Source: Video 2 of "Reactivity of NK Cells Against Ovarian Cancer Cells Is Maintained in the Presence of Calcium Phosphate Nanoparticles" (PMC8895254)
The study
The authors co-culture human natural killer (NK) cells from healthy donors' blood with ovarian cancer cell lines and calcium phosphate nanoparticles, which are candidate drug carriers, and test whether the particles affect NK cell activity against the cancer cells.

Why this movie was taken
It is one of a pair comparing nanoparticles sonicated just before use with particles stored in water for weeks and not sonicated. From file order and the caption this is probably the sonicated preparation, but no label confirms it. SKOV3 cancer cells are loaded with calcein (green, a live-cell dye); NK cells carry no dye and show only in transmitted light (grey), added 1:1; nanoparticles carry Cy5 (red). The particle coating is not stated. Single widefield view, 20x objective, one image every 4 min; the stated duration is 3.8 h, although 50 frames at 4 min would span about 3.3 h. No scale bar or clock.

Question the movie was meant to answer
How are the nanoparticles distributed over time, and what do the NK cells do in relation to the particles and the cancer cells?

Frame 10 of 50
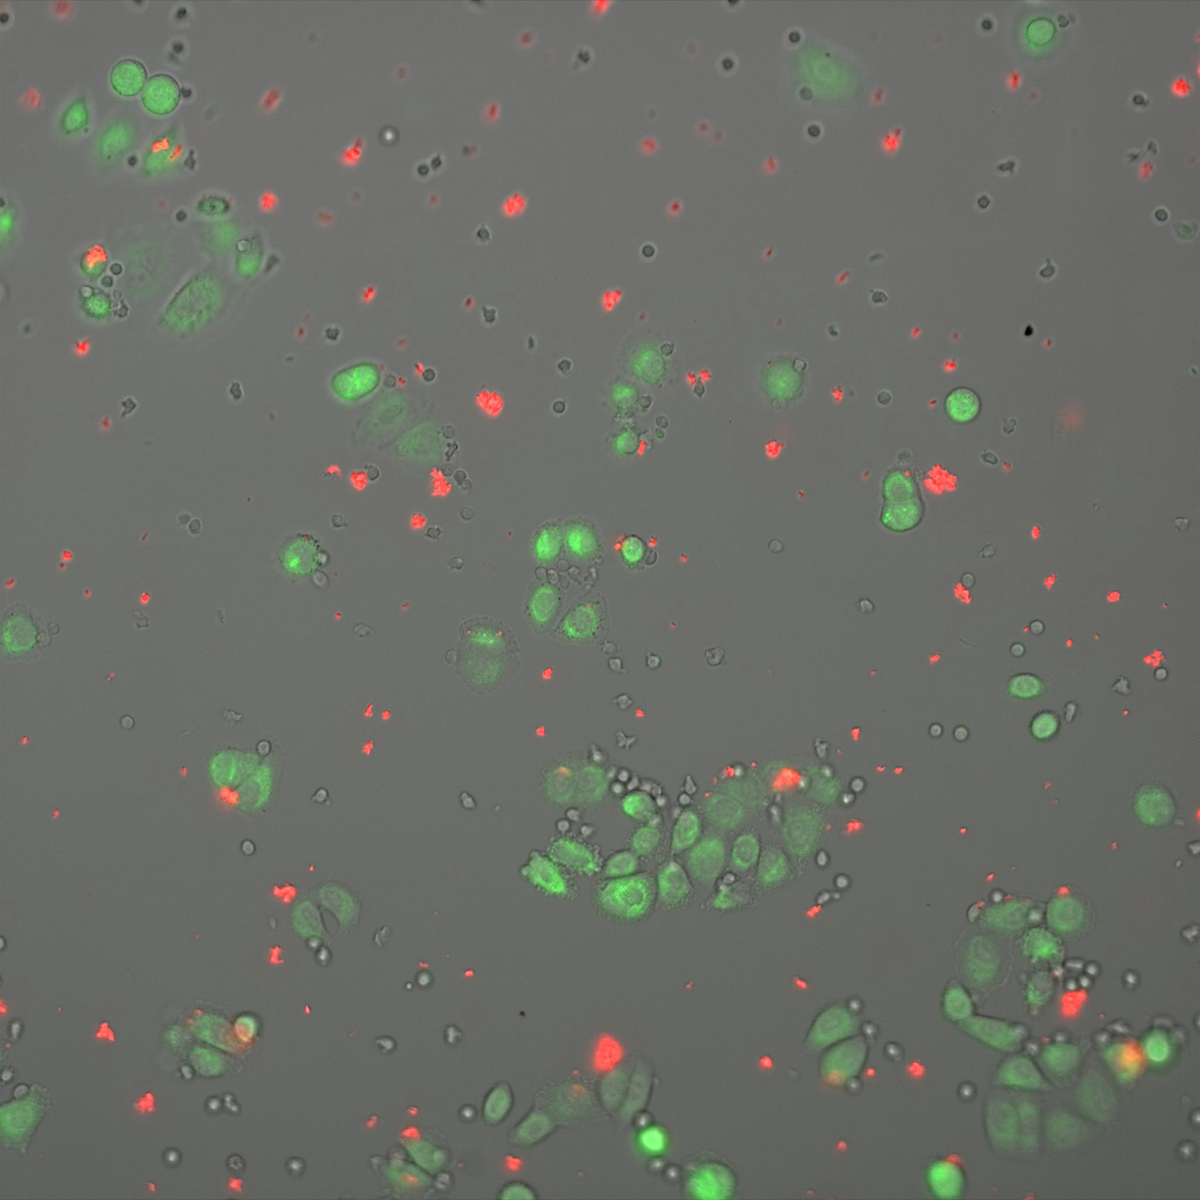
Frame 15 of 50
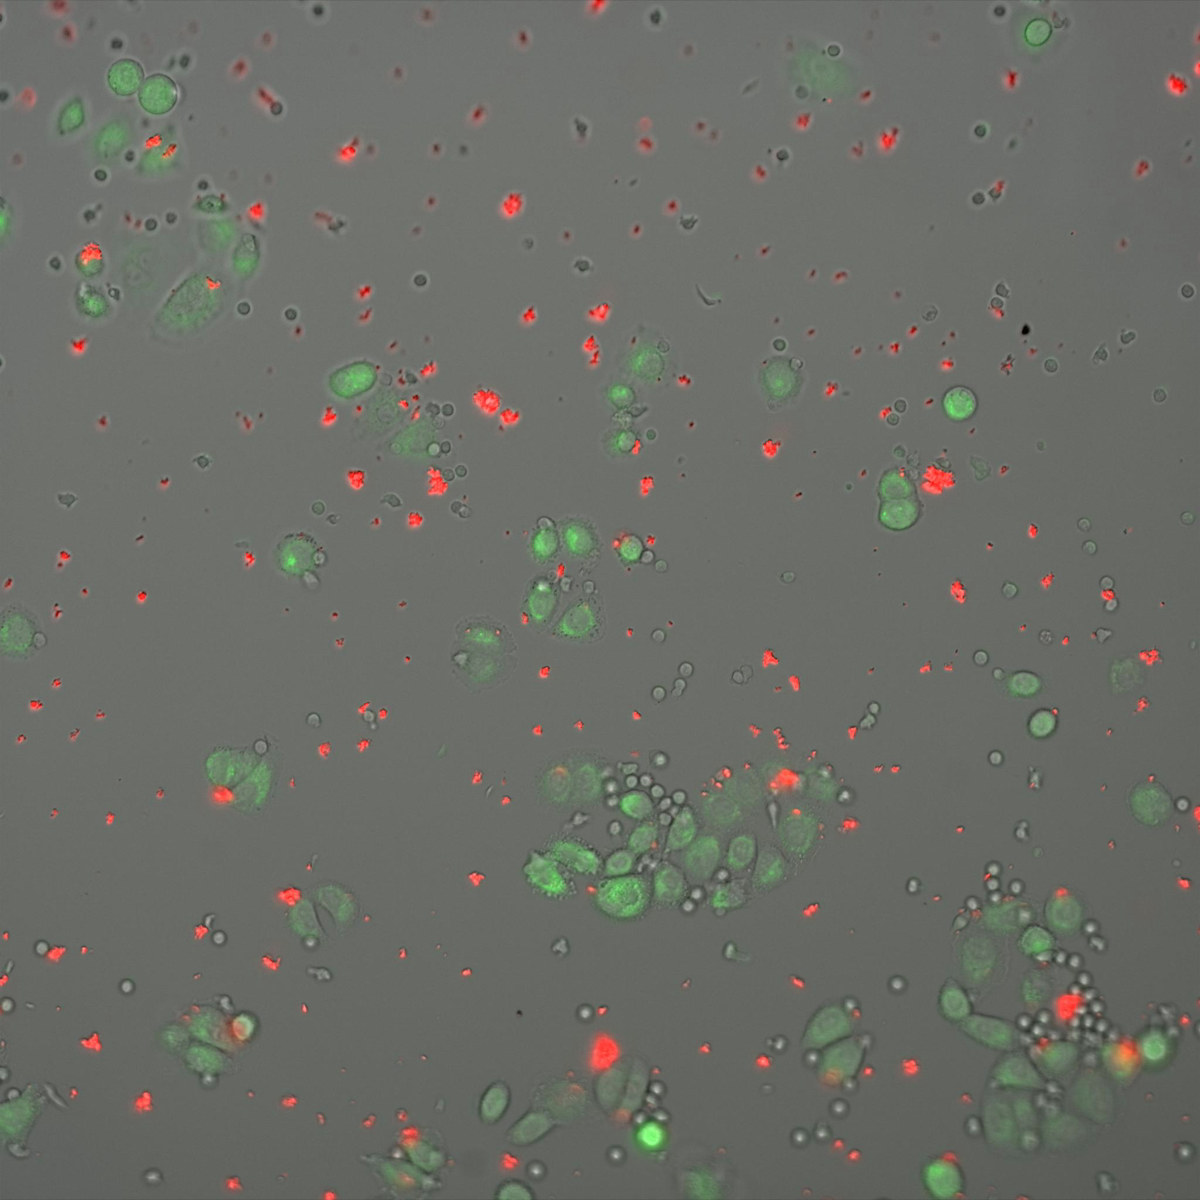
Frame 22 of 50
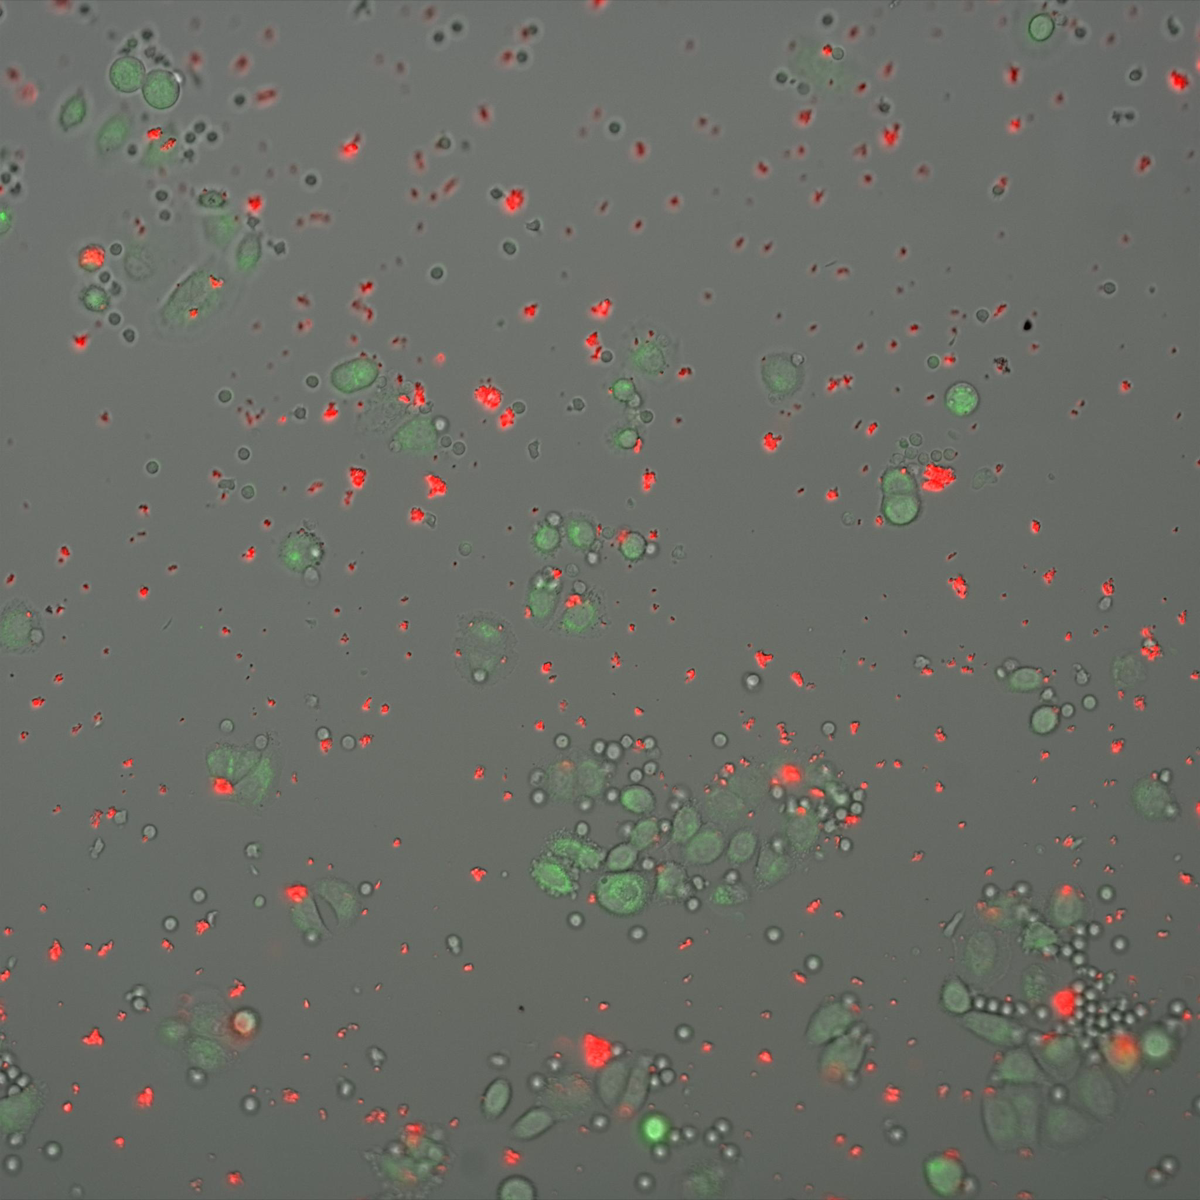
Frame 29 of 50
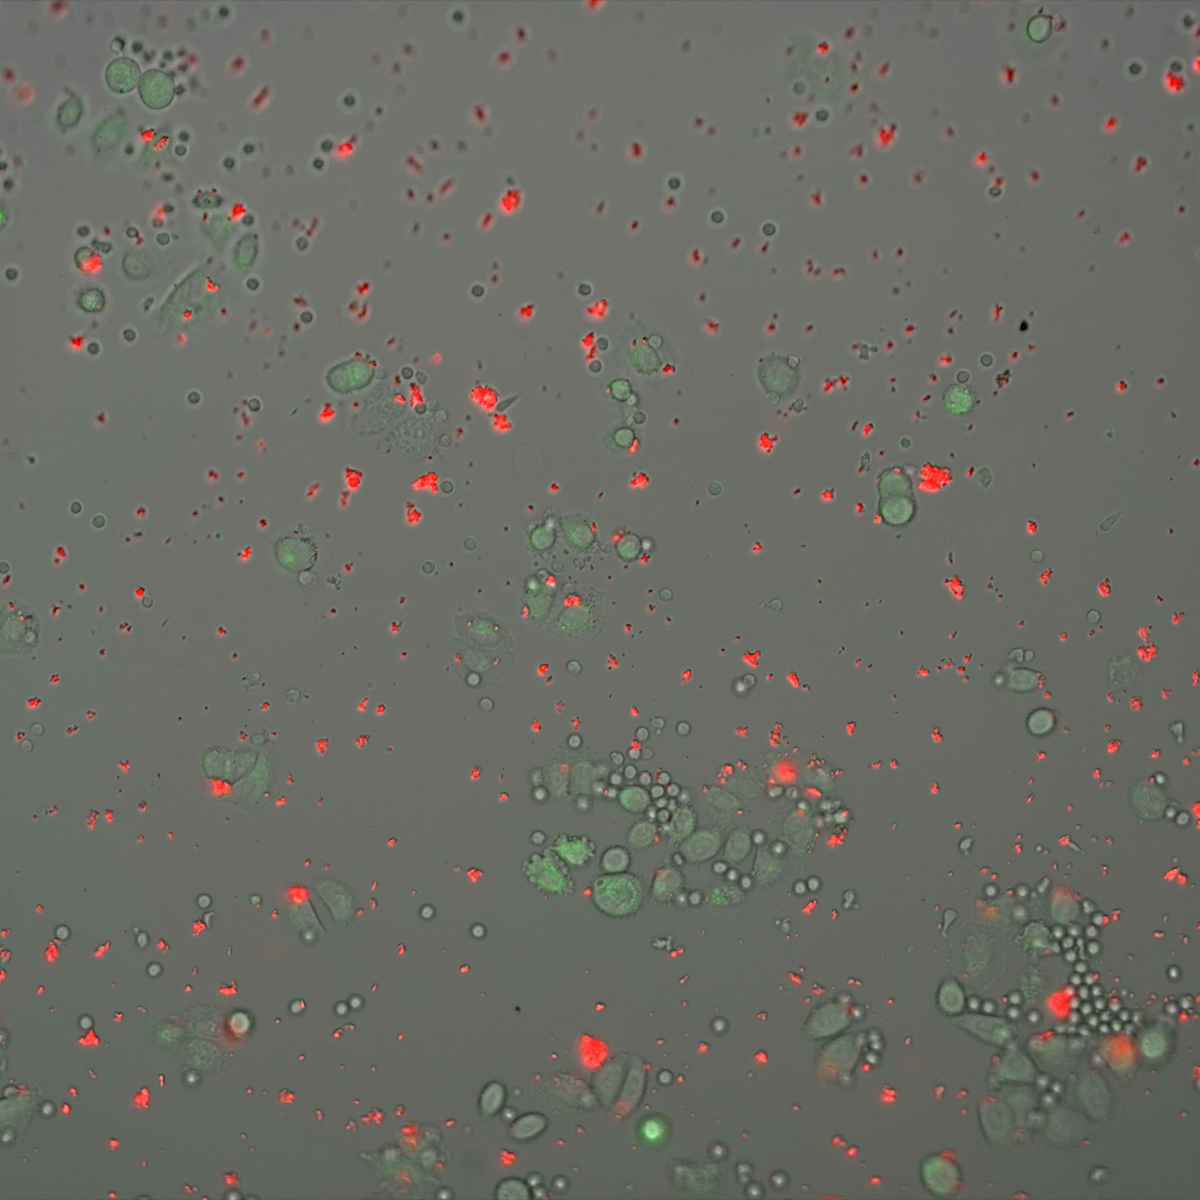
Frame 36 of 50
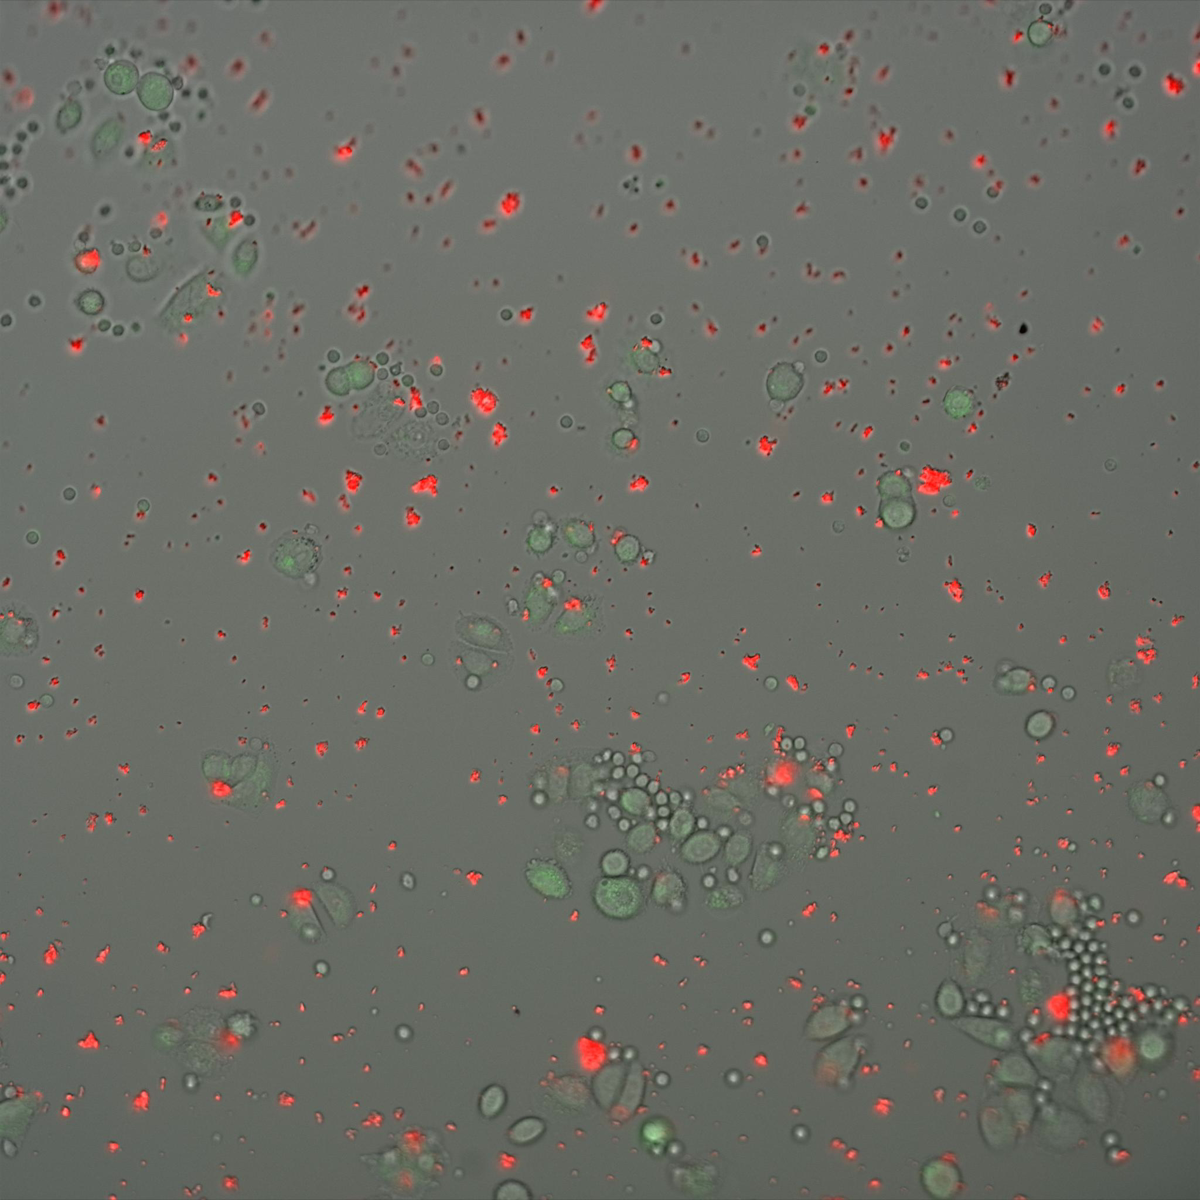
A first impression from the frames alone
NK cells mass at some dead SKOV3 cells but not at others. Seen: after the spiky cell beside the large agglomerate loses most of its calcein, NK-sized cells collect there. They reach about twenty by frame 15 and form a packed cluster that lasts to the end. Small cells also gather around the trio's remnants late on. The granular dead cell at the central island's lower edge and several other remnants attract only a few. Inference: only some deaths may attract or retain NK cells, through chemokines from an engaged NK cell, exposed ligands or sticky remains. Drift toward a sheltered hollow or adhesion to the particle-coated site could also produce it.

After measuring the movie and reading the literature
Drifting NK cells may pile up in pockets
The immune cells that seem to crowd around one dead cancer cell do not sit against it; a one-way drift across the dish and trapping in sheltered hollows explain the pile better than attraction to the dead cell, although no bead control tests this.

Two limits come first. No bead control, dyed NK tracks or flow reading exist for this movie, so drift as the cause of the pile is inferred. And the drift signal, though clear when frames are pooled, is carried by a minority of free objects.

The first reader saw NK cells massing at one dead SKOV3 cell beside a large agglomerate, and few at other remnants. The mass is real: the right-hand bay holds 12 NK-sized cells in frame 10 and 54 in frame 50, and packed cells hardly move.

It is not at the dead cell. Two of 12 clustered cells lie near that cell's centre in frame 10, and 0 of 54 in frame 50; the pack grows on the far side of the agglomerate. NK cells were in the bay before the green loss, although the count rose about twice as fast afterwards, which is the best evidence for the reader. A pocket in the central island reaches about 20 cells with no large agglomerate in it.

Pooled over frames, free NK-sized objects share a jump of about 340 pixels toward the lower left between consecutive frames, the top peak in 4 of 4 time windows and absent in the mirrored direction. In one window a second peak is nearly as high, lag 2 does not confirm it, and single frame pairs seldom show it. Stage movement is too small to explain it.

Independently of any tracking, NK contacts crowd the upstream faces of cancer cells three to four times more densely than the downstream faces, and 13 of 17 objects lean that way; four do not, two of them clearly. The bay cells lie increasingly upstream of the agglomerate, and growth slows as free cells become scarce.

The simplest account, about 70% likely, is that loosely attached NK cells are carried by fluid flow or along a tilted slide and lodge in hollows facing upstream, where contact with tumour cells, particles and each other holds them. Attraction to certain deaths is not supported: at 6 step losses of green, nearby NK counts changed no more than at matched cells, though this test is weak. Agglomerate stickiness and NK-NK adhesion may well contribute.

Video_1 shows neither this stream nor a comparable pack, but it differs in preparation. The paper's Figures 1 and 5, supplement and the passages read mention neither. T-cell swarming is the nearest precedent, and its hallmark, turning toward the target, was not shown here. The lesson is practical: NK contact counts in this movie depend on which way a cell group faces.

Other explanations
1. Some deaths attract or retain NK cells: about 10%. For: growth roughly doubled after the green loss. Against: 0 of 54 clustered cells touch the remnant at the end; across 6 step losses found among 84 cells, the change in nearby NK cells is 0.14, against 0.21 (sd 0.26) for time-matched other cells, p 0.55; late counts are 0.43 against 1.05. Limit: 6 events, and the 25 px ring misses the bay cluster, so this is a weak negative.

2. The agglomerate is the sticky target: about 10% as main cause, plausible contributor. For: early chains touch it; it is the nearer object. Against: the box around the other large agglomerate near x600 y1050, which touches two SKOV3 cells, holds only 2-11 cells through the movie; few lie against the particle; the central pocket has none. That is one comparison agglomerate.

3. NK-NK adhesion or swarming: about 10% as main cause, likely contributor. For: close packing, low mobility, rate rising until about frame 35. Against: upstream-biased growth; the rate falls later as free cells fall from 18.0 to 7.6 per frame. Not separable here from supply.

4. Focus, bleaching or counting artefact for the cluster itself: under 3%. Green falls in nearly all cells, so death can be called only from a step or from shape.

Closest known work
Nearest opened: PMC7669268 (passages). Cytotoxic T cells engaging cognate tumour masses recruit distant T cells through CCL3/CCL4. Same: lymphocytes pile up at a target site over time. Differs: there tracks turn toward the target; here the measured displacement points one way across the field. What is left as new here: no biology, only a warning about drift in this one movie.
PMC3945532 (passages): resting and IL-2-activated human NK cells in microwells; rounding, conjugation and attachment. No massing at selected dead cells in the passages read.
PMC5562680 (passages): NK-92MI with MCF7 in connected microwells; notes that NK cells in vitro tend to accumulate into large 3D structures.
PMC5225448 (abstract only): NK clusters localise IL-2.
One search for convective drift of non-adherent lymphocytes found no direct match.

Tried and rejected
Nearest-neighbour linking showed no net drift and a small-window correlogram put its main peak near zero; both cut off near or below the size of the jump. The larger window found it, so the window was widened after the first tests failed; the check against that choice is that the same vector recurs in 4 of 4 separate time windows. Peaks from single frame pairs were too noisy. In Video_1 the same measure gives a strong short-range peak (40 px down, centroid about 32 px down), so it can detect movement there, and that movie too has some net downward motion. Object averages of dx and dy alone were borderline (dy -0.14, se 0.08; dx 0.18, se 0.11). The automatic step finder caught only 6 of 84 cells and misses gradual losses. Detector thresholds were set by eye.

